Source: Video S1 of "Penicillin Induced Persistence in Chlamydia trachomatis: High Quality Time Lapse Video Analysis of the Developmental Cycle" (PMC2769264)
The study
The authors use time lapse microscopy and DNA quantification to follow Chlamydia trachomatis, a bacterium that grows only inside host cells, in a membrane-bound compartment called an inclusion. They compare infected cultures without penicillin, with penicillin, and after its removal.

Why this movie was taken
It is the untreated reference, without penicillin. Live cultured cells infected with strain L2 were filmed by interference contrast microscopy in a sealed chamber at 37°C. The caption says McCoy cells, but the methods and main text say BGMK (monkey kidney) cells, so the host line is unsure. There is one panel and no fluorescent marker; the orange-brown tone is not stated to report anything. Images were taken 1 min apart and compiled at 25 frames/s, but the file repeats frames, so time per file frame is unsure. No clock or scale bar is visible in the two frames checked. The authors' circle marks a cluster of cells to follow; their arrow, when shown, marks an inclusion. The picture is dimmed in the last usable frame.

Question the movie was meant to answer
What happens in the circled infected cells over time without penicillin, and when and where do any changes appear?

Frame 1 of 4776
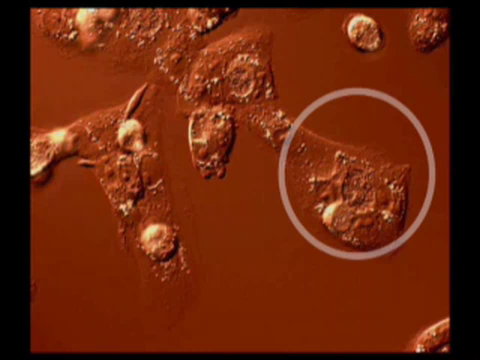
The host cells here are adherent mammalian cells carrying Chlamydia trachomatis L2, which can multiply only inside an inclusion, a host-derived vacuole whose membrane the bacteria modify with their own proteins. In the known cycle, an infectious elementary body enters, converts into a reticulate body and divides repeatedly. The inclusion usually sits near the nucleus, where it draws lipids and other nutrients from the host. Reticulate bodies later turn back into elementary bodies, which leave by host lysis or by extrusion of the inclusion, typically after about two days for L2. Without penicillin, which disrupts chlamydial division, this film tests how that cycle runs undisturbed.

The circled cells are attached and well spread, with thin cytoplasm at their margins, a broad process reaching a neighbouring group, and scattered granules, probably lysosomes, lipid droplets or mitochondria. Among several smooth, nucleus-like ovals near their centre lies a rounded, coarsely grainy patch, which could be an inclusion holding dividing bacteria, so this is not clearly an early infection; interference contrast shows only refractive-index gradients and cannot identify bacteria. The smooth, refractile body at the cluster's lower edge could be a vacuole or a rounded cell lying on top. Several cells elsewhere are rounded, which could mean mitosis, poor attachment or dying cells; one frame cannot separate these.

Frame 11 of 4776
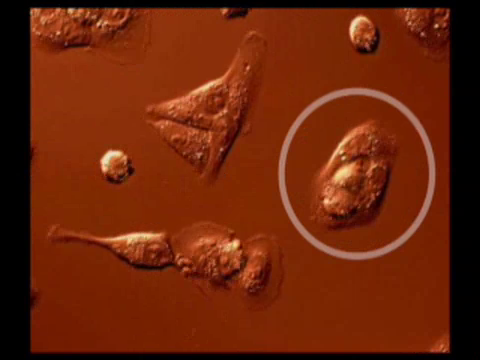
The cells cannot have remodelled this much in a few minutes: nearly every attached cell has a new shape, place or neighbours at once, so this is a cut or time jump, not a response to infection. A rounded cell away from the cluster sits in almost the same place in both, suggesting the same field at another time. The circled cells have lost the grainy central patch and their link to the neighbouring group, so this is probably an earlier stage of the infection and the opening frame a preview of a later one.

Here the circled cells form a compact, thick group with a narrow, thin skirt of cytoplasm, so they adhere but spread little. Their raised centre could be a nucleus, overlapping cell bodies or a rounded cell on top; no clearly bounded, particle-filled vacuole is evident. Nearby cells keep broad lamellae or a long, anchored process, probably reflecting actin-based spreading and traction. This looks like a viable, sparse culture, and a better baseline for following inclusion growth.

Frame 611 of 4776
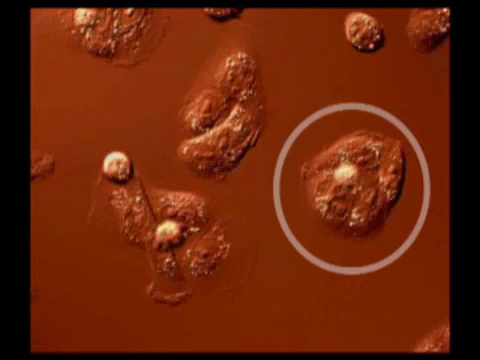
The host cells carry on crawling and spreading, with no visible sign that the bacteria are hindering them. The film's own label reaches 6 h post-infection a little past the middle of this interval, which ends near 10 h at the same pace. In other work reticulate bodies begin dividing only at 9–12 h (PMC5752669), so inclusions this young would be hard to resolve here. The circled cells flatten into a broader, rounder sheet in which nucleus-like outlines and scattered granules become clearer, while no growing, particle-filled vacuole appears. Their bright, dome-like body wanders from near the middle to the cluster's edge and back over its centre, so it is more likely a rounded or dying cell carried on top than a nucleus or inclusion.

Nearby, a spindle-shaped cell leaves the field; what is probably the same cell returns with a similar body on it and joins its neighbours. The isolated round cell keeps forming and losing blebs without dividing or spreading, which fits damage better than mitosis, though infection need not be the cause.

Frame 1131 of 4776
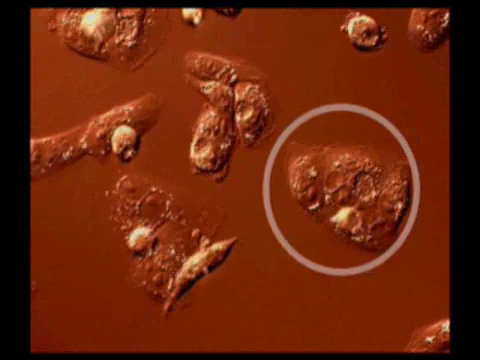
The circled cells now probably hold a young inclusion, in which reticulate bodies would be dividing while the host supplies nutrients and membrane lipid. The authors' arrow marks a spot near the cluster's centre from the film's 12 h label to just past 18 h. Little stands out there at first; later a small, rounded, grainy patch becomes distinct among smoother, nucleus-like ovals. Its texture would fit packed bacteria, but without a label I cannot exclude host granules, and individual bacteria are not resolved.

At least some hosts can still divide. In the middle group a spread cell rounds up, stays round for roughly half an hour, then elongates and within about ten minutes becomes two rounded bodies. One flattens within half an hour and the other about two hours later. This sequence fits mitosis and cytokinesis, although chromosomes are not resolved. Chlamydia has been reported to hinder cytokinesis in infected cells (PMC2657910), so this cell may be uninfected or lightly affected. A member of the left group instead blebs violently, respreads, blebs again into rounded lobes and draws into a thick spindle, which shows strong cortical contraction rather than a clean division. A long cell crawls in and reaches a rounded body. The circled group only flattens and broadens, shifting slightly as a unit.

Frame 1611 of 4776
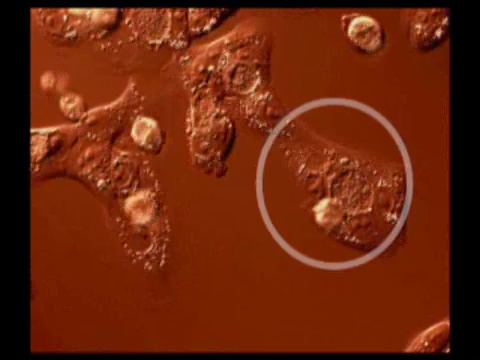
The bacteria in the circled cells are probably multiplying fast enough to enlarge their inclusion visibly. The grainy patch the authors' arrow marked earlier widens gradually to nearly twice its width, about three times its area, into a rounded, coarsely textured compartment among smoother nucleus-like ovals. This strengthens my inclusion reading, since scattered host granules would not be expected to expand as one bounded body. The film passes its 24 h label here and ends the interval near 27 h. In other work the bacterial number doubles about every 1.8 h up to 24 h, when the first conversion toward elementary bodies is detected (PMC5752669), a switch this optics cannot show. Similar rounded, grainy compartments in the middle and upper groups may be further inclusions.

The host cells still move: the circled group stretches out and meets the middle group, while the thick spindle cell shortens and rounds up. The isolated round cell becomes smoother and slightly larger with fewer blebs, so my damage interpretation is less secure, though no division is seen.

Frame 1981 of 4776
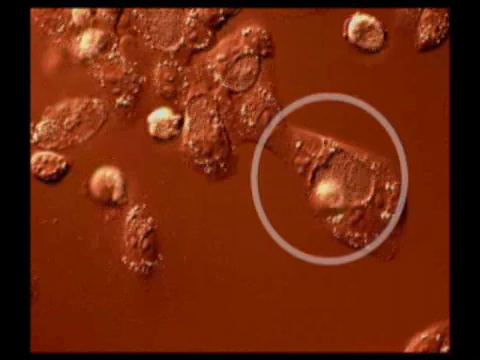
The bacteria keep multiplying and the inclusions now take up much of several host cells, as the film's label passes 30 h post-infection. In the circled group the compartment widens gradually, by about a quarter, gaining a smooth, sharp border and finer, more even contents. That fits a membrane expanding around more tightly packed bacteria. In other L2 infections many reticulate bodies are turning into smaller elementary bodies by now, but this optics cannot identify the forms. The ringed compartment in the middle group enlarges similarly, which supports it being an inclusion too.

The left group breaks up. One member crawls off, spreads broad, thin lamellae, then draws them in and narrows, so its actin machinery still works. Another develops a large grainy compartment, then late in the interval abruptly loses its taut edge and becomes a flat oval. This could be loss of adhesion or early host death, but no bacterial release is visible. The circled cells remain attached.

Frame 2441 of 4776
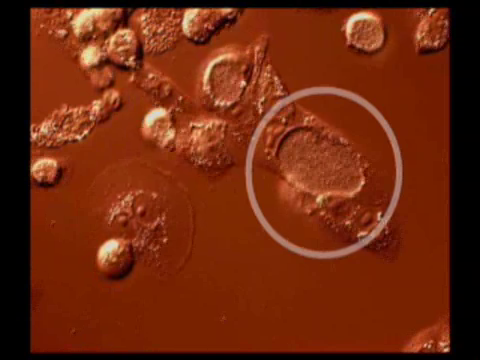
The bacteria still have a living host to feed on in the circled group. Their inclusion enlarges steadily, by roughly two-thirds to three-quarters in area, into a smooth-edged oval packed with fine, even grain that presses cytoplasm and nucleus-like ovals to the margins. The film passes its 36 h label and, at the same pace, reaches nearly 41 h. In another C. trachomatis study, elementary bodies made up about 70% of the bacteria by 40 h and inclusions grew mainly before 28 h (PMC5752669), so growth here seems to run later. The border stays intact, so release is not visible. The dome-like body slides across the inclusion and off its edge, confirming that it was separate.

Other hosts fare differently. The middle group's ringed cell rounds up, probably losing adhesion around its growing inclusion. The flat oval at the left shrinks into a coarsely granular remnant, making host death more likely. The crawling cell spreads a wide, thin lamella and shows no large inclusion, so it may be uninfected. The isolated round cell now holds an evenly grainy disc; it may be infected rather than simply damaged, as I first thought.

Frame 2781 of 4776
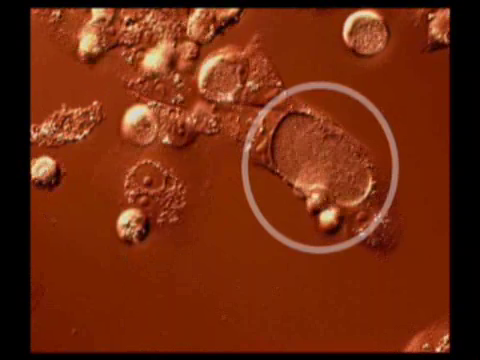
The bacteria have not yet broken out of the circled host, although the film passes its 42 h label and ends the interval near 46 h, when other L2 infections hold many elementary bodies and may be near release. The inclusion still enlarges gradually, by about 40% in area, with fine, even grain inside a sharp border. Its membrane must therefore still be expanding as bacteria or fluid accumulate, while cytoplasm thins to a narrow rim.

Below the inclusion, what is probably a neighbouring cell or a lobe of the same host first lies flat, then within the last half of the interval retracts, rounds and separates into two refractile bodies. Late division and death-related blebbing are both possible; the intact inclusion border argues against bacterial escape.

The isolated round cell's grainy disc enlarges, strengthening the view that it is infected. The crawling cell retracts and re-extends its lamella around a clear nucleus with a nucleolus, and still shows no inclusion.

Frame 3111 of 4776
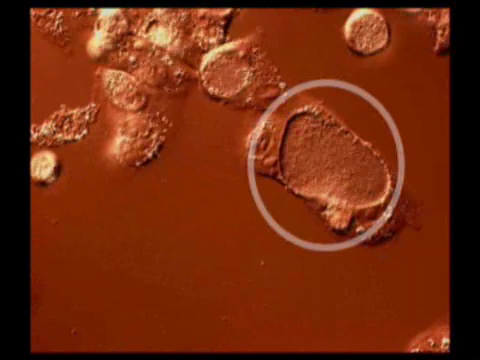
The bacteria are still confined in the circled host even as the film's label passes 48 h post-infection. In other live imaging, inclusions began to rupture anywhere from 36 h on and not in step (PMC5353685), so an intact one now is not unusual. The inclusion gains only about a tenth in area and its border stays sharp. This slower growth could mean fewer dividing reticulate bodies as elementary bodies accumulate, or a host running short of room, membrane or nutrients. Cytoplasm along the far side thins to a narrow rim, and a granular strand reaching toward the middle group detaches and retracts.

The two refractile bodies below the inclusion quickly become one lumpy, grainier body against the host; this fits blebs being drawn back, though daughter cells settling down remains possible.

In the middle group, a rounded cell flattens early in the interval, and a broad, thin lamella then appears around it and the crawling cell, so some hosts can still spread. The crawling cell later contracts into a thick, granular mound that hides its nucleus. The isolated round cell is now almost filled with grain, supporting infection.

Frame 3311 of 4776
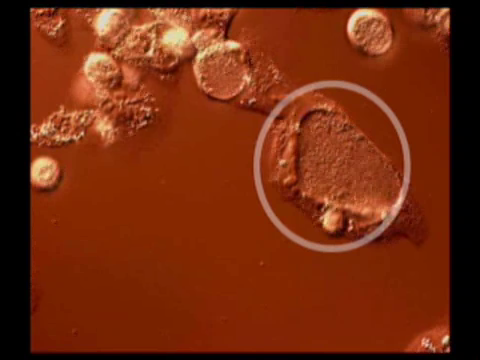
The bacteria remain enclosed in the circled host past the film's 54 h label, but their inclusion has stopped enlarging measurably. This continues the slowdown and fits fewer dividing reticulate bodies or an exhausted host. The grain gradually coarsens and the border softens along the near and lower sides, perhaps because the membrane is weakening or the compartment is tilting out of focus; no contents visibly spill. The host still grips the substrate: its far edge becomes straight and taut between a thin foot and a renewed cytoplasmic bridge to the middle group, suggesting tension across the cell.

The former crawling cell deteriorates. Its granules clump, a smooth, bleb-like bulge forms and then shrivels, and its body collapses late in the interval, so death now seems more likely than contraction for movement. Its neighbour rounds up quickly at the end, probably losing adhesion; lysis is not visible. In the middle group, the grainy compartment becomes rounder and more sharply bounded, consistent with an intact inclusion.

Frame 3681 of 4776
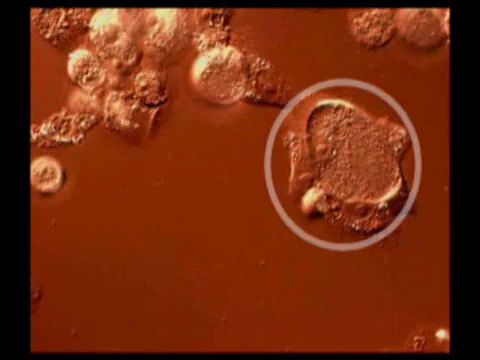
The bacteria are still enclosed in the circled host past the film's 60 h label, although that host is losing its stable shape. The inclusion does not grow measurably but shortens and rounds. For most of the interval the far edge stays taut; then it quickly ruffles outward and collapses into a notched, granular margin as the thin foot draws in. This fits lost adhesion and cortical contraction, perhaps as the host fails. The inclusion's near and lower borders sharpen again, so their earlier softening was more likely tilt or focus than a weakening membrane. Small rounded bodies appear over or within the coarse grain; vesicles or host material lying above are possible.

The isolated, grain-filled round cell, joined by another rounded cell, breaks down first. About two-thirds through the interval, just before the 60 h label, it loses its smooth, refractile rim within about ten minutes and becomes a coarse, granular mass. Several bright specks then appear on the bare substrate nearby, and most soon fade or drift away. This suggests host lysis with release of some bacteria, debris or both, though single bacteria are not resolved. A spread cell at the field's lower edge also shrinks late to a granular remnant, probably dying.

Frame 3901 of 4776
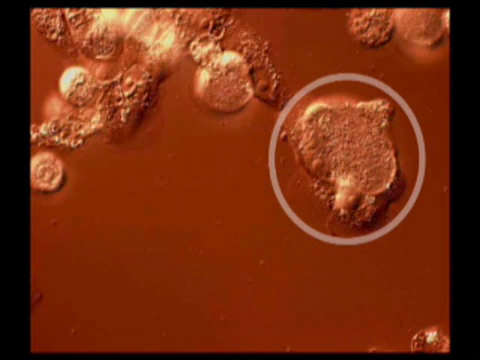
The bacteria still appear to be held in the circled host, which is now contracting around a full inclusion. The host's strip of cytoplasm on the side facing the left group first re-forms a straight, taut edge, then draws in within about a sixth of the interval until it lies against the inclusion. Actin-myosin contraction after loss of adhesion would explain this. Later that side becomes lumpy and the inclusion's border there is hard to trace, while the opposite lower border stays sharp. The inclusion looks slightly smaller, but tilting or compression could do this as well as leakage, and no grain spreads outside. Opposite, along the former taut far edge, host cytoplasm pushes out a smooth wedge that turns granular, so the cortex may still have been active before deteriorating. The lower lobe shrinks into a coarse mass.

The left group flattens into coarse, granular material around nucleus-like outlines, so these cells have lost height, though that alone does not show death. The middle group's rounded inclusion stays intact beside a spread neighbour with a clear nucleus. The coarse mass left by the formerly isolated round cell does not disperse further, so much of its contents probably stayed clumped after it broke down.

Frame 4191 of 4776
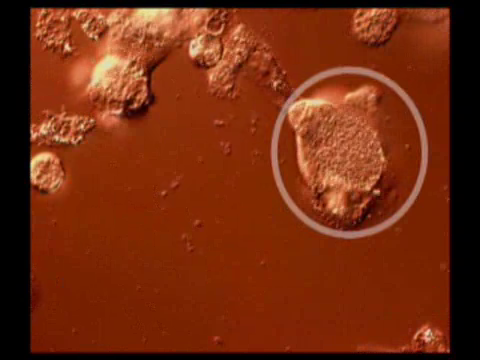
The host cell holding the middle group's rounded inclusion breaks open just after the film's 66 h label, giving the clearest sign yet of bacterial release. Within about a quarter of an hour its taut dome collapses into a flat, granular patch, and within about another ten minutes specks lie across the nearby bare substrate. Some of the larger ones stay put afterward. Loss of both the inclusion and host membranes would explain this abrupt change better than slow extrusion of an intact inclusion. In other L-strain infections the inclusion ruptures first and the host membrane fails 15–30 min later (PMC5353685); that order cannot be separated here. The specks are probably bacterial clumps, host debris or both; single elementary bodies would be too small to identify.

The circled host has not followed: its inclusion stays packed and bounded, though its lower border softens late. Smooth cytoplasm on the side facing the ruptured cell bulges, extends a wedge toward that cell's still-spread neighbour, then rounds up, suggesting remaining cortical activity. The left group's flattened cells draw steadily into a thick mound, so at least one probably still contracts.

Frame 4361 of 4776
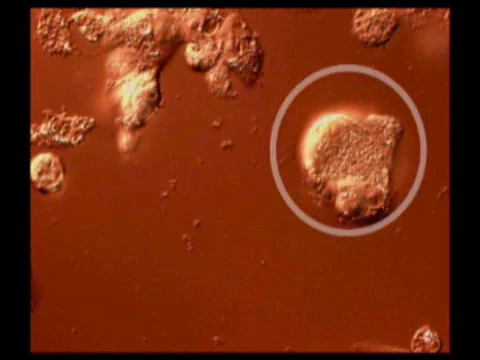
The bacteria are still enclosed in the circled host as the film's label reaches 72 h, but that host loses its last grip on the middle group. Its upper corner first draws out into a taut strand reaching a spread neighbour there, a cell with a clear nucleus lying beside the flat patch left by the ruptured host. The strand then parts near mid-interval, and the circled host rounds up quickly, piling smooth cytoplasm into a thick cap on the freed side. Cortical tension released from its anchor would explain this, so the host probably still keeps a working cortex. The inclusion looks shorter and squarer, its far-side border straightening, but stays evenly packed; with no grain spilling, compression or tilting fits better than leakage.

The neighbour also draws back over the rest of the interval into a compact, granular mound that hides its nucleus. Contraction of a surviving cell would do this, although recoil of a dying one is possible. The specks barely move, suggesting they stick to the substrate.

The left group's mound narrows and pushes out a small bulb, probably a bleb or protrusion.

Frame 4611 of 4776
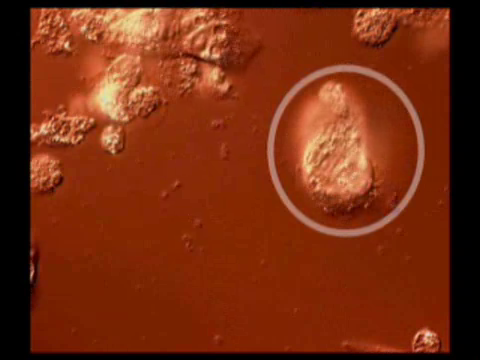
The circled host is now losing its hold on the substrate, and its bacteria may be near release, though escape is not clearly seen. Early on its smooth cap thins into a taut edge, as a contracting cortex would do. The upper part then lifts out of focus, and late in the interval the body quickly swings upright and narrows, leaving a granular fringe around its remaining foot. The evenly packed inclusion is no longer traceable: a lumpy mass lies below a blurred upper part. Upright tilting could hide an intact inclusion, but rupture is possible, and the fringe could be adhesion remnants, host debris or bacteria.

Two other hosts fail abruptly and almost together, about two-thirds through the interval. In the middle group, a rounded cell swells and within about ten minutes collapses into flat granules, consistent with lysis; no bacteria are resolved. The smooth round cell at the left loses its refractile rim at nearly the same time and turns coarse, suggesting membrane failure. The left mound blebs and breaks into rounded and granular bodies, so contraction there has probably given way to death.

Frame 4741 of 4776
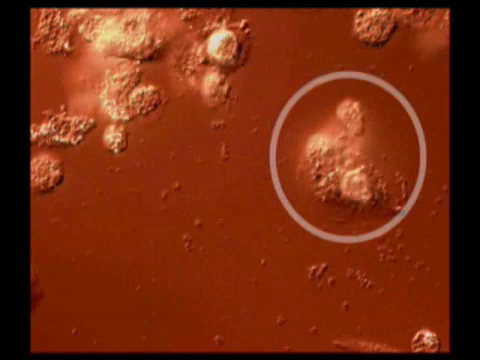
The circled host finally breaks open, just before the film's 78 h label, and probably releases its Chlamydia. Within about a sixth of the interval its tall body collapses to a much smaller, coarse mass, while clusters of specks appear on the bare substrate beyond its foot and mostly stay put. This abrupt loss of volume with scattered material fits rupture of inclusion and host membranes better than extrusion of an intact inclusion. The specks may be bacterial clumps, host debris or both; single elementary bodies are not resolved. Much of the inclusion was therefore probably still held when I lost sight of it in the previous note. Afterward a smooth, rounded body at the remnant's lower side turns grainier and less sharp, perhaps a bleb or vesicle failing.

In the middle group, a spread cell rounds up at about the same time, leaving a granular fringe, which fits lost adhesion rather than lysis. A smooth neighbour gradually coarsens, suggesting membrane failure. Untreated hosts thus fail at times spread over many hours, although a few coincide, which fits the stochastic rupture seen elsewhere (PMC5353685).

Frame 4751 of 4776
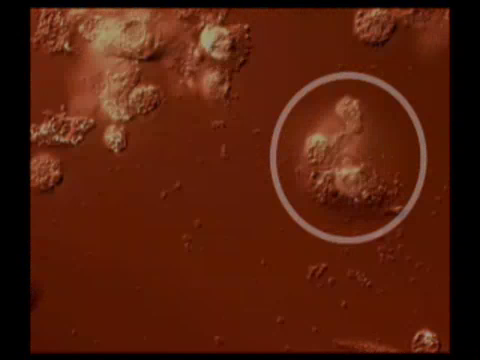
The circled host's remains are still settling after its rupture, with no second burst of release visible. The upper lobe stays a rounded body on a narrow neck, as it already was, while the smooth body near the foot broadens and flattens into the granular base. Residual cytoskeletal recoil and swelling of leaky membrane pieces could do this without a living cell, and some bacteria may still be trapped in the debris. The larger specks beyond the foot stay in place, which again fits material stuck to the substrate.

In the middle group, the recently rounded cell shows a smooth cap on one side and grain on the other. It has shifted between this and a more even outline since it rounded, so this looks like continued blebbing or cortical movement rather than a new membrane failure, and no collapse or scatter follows yet. The overall dimming is the film fading out, so fainter specks disappearing does not mean that they dispersed.

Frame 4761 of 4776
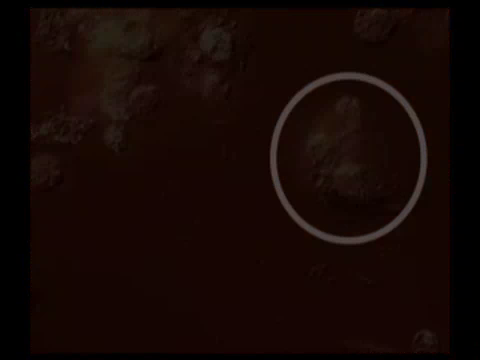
The remains of the circled host show no further biological change that can be trusted here. Its upper lobe, side body and granular base keep their places, so the wreck neither disperses nor recovers a spread shape. The fade-out hides fine texture and most specks, so it cannot show whether more bacteria leave. The recently rounded cell in the middle group also stays in place without an evident collapse, so its fate remains open.

The film therefore ends with the circled inclusion having enlarged, stopped growing measurably by about 54 h, and probably ruptured with its host just before 78 h. That long delay suggests that a full inclusion alone does not trigger release. Loss of host adhesion and membrane integrity may have helped decide the timing, although hours in a sealed chamber could also have stressed these cells. Whether the released material was infectious cannot be judged without a label or a reinfection test.

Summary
Chlamydia trachomatis multiplies inside an inclusion, using host nutrients and membrane lipid, and must leave the host to infect others. The opening frame closely matches frames 1497 to 1505, so it is a preview from about 25 h rather than an early time. After the film restarts, the hosts crawl and spread with no visible inclusion around 6 h, and one middle-group cell probably divides near 16 h. The authors' arrow marks a spot from 12 h, where a small grainy patch is distinct by about 18 h. Between about 19 and 27 h it triples in area and becomes a bounded compartment. It goes on enlarging to about 52 h, more slowly toward the end, as its border sharpens and host cytoplasm thins to a rim. Its grain becomes finer at first. Growth is no longer measurable by about 54 h, when the grain coarsens. From about 60 h the host contracts and gradually loses adhesion, but the inclusion stays packed. The isolated round cell breaks down just before 60 h and a middle-group host just after 66 h, both with scattered specks. By 72 h the circled host is rounded, and just before 78 h it collapses, scattering specks. Individual bacteria and their developmental forms are never resolved.

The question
The movie answers this partly: clearly for inclusion growth and host collapse, less so for bacterial release. In the circled group, one central compartment is first evident shortly before frame 1131, is larger at 1611, and enlarges through 1981, 2441 and 2781, reaching roughly thirteen times its frame 1131 area by 3111. It fills most of the host by 3111 to 3311. Host edges retract by 3681 and 3901, the tether to a middle-group neighbour parts before 4361, and the host tips up by 4611. It collapses near frame 4645, leaving a coarse remnant and specks. Neighbours fail at other times, from about 59 h on, although a few coincide. Whether the specks include bacteria, and whether these are infectious, cannot be judged, nor can the exact onset of growth.

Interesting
The circled inclusion stays packed for roughly a day after its visible growth stops. Release may need a separate trigger, such as a bacterial signal or host weakening. In other infections inclusion rupture is stochastic from 36 h and host lysis follows within 15–30 min (PMC5353685). I am moderately sure of the plateau, although thickening would be hidden. Volume imaging with fluorescent bacteria, a membrane-integrity dye and timed reinfection assays could test this.

The circled host retracts, loses its tether and tips up before rupturing. Actin-myosin tension on a weakly attached host might help break it, but both could follow from dying. I am confident of the order, not the cause. Myosin inhibition, stronger adhesive coatings and an uninfected sealed-chamber control would help.

The isolated round cell never spreads, yet a grainy disc grows inside it before the cell turns coarse and sheds specks just before 60 h. Host spreading may not be required for bacterial growth. Infection there is probable, not proven. Labelled bacteria in cells kept round on non-adhesive micropatterns could test it.

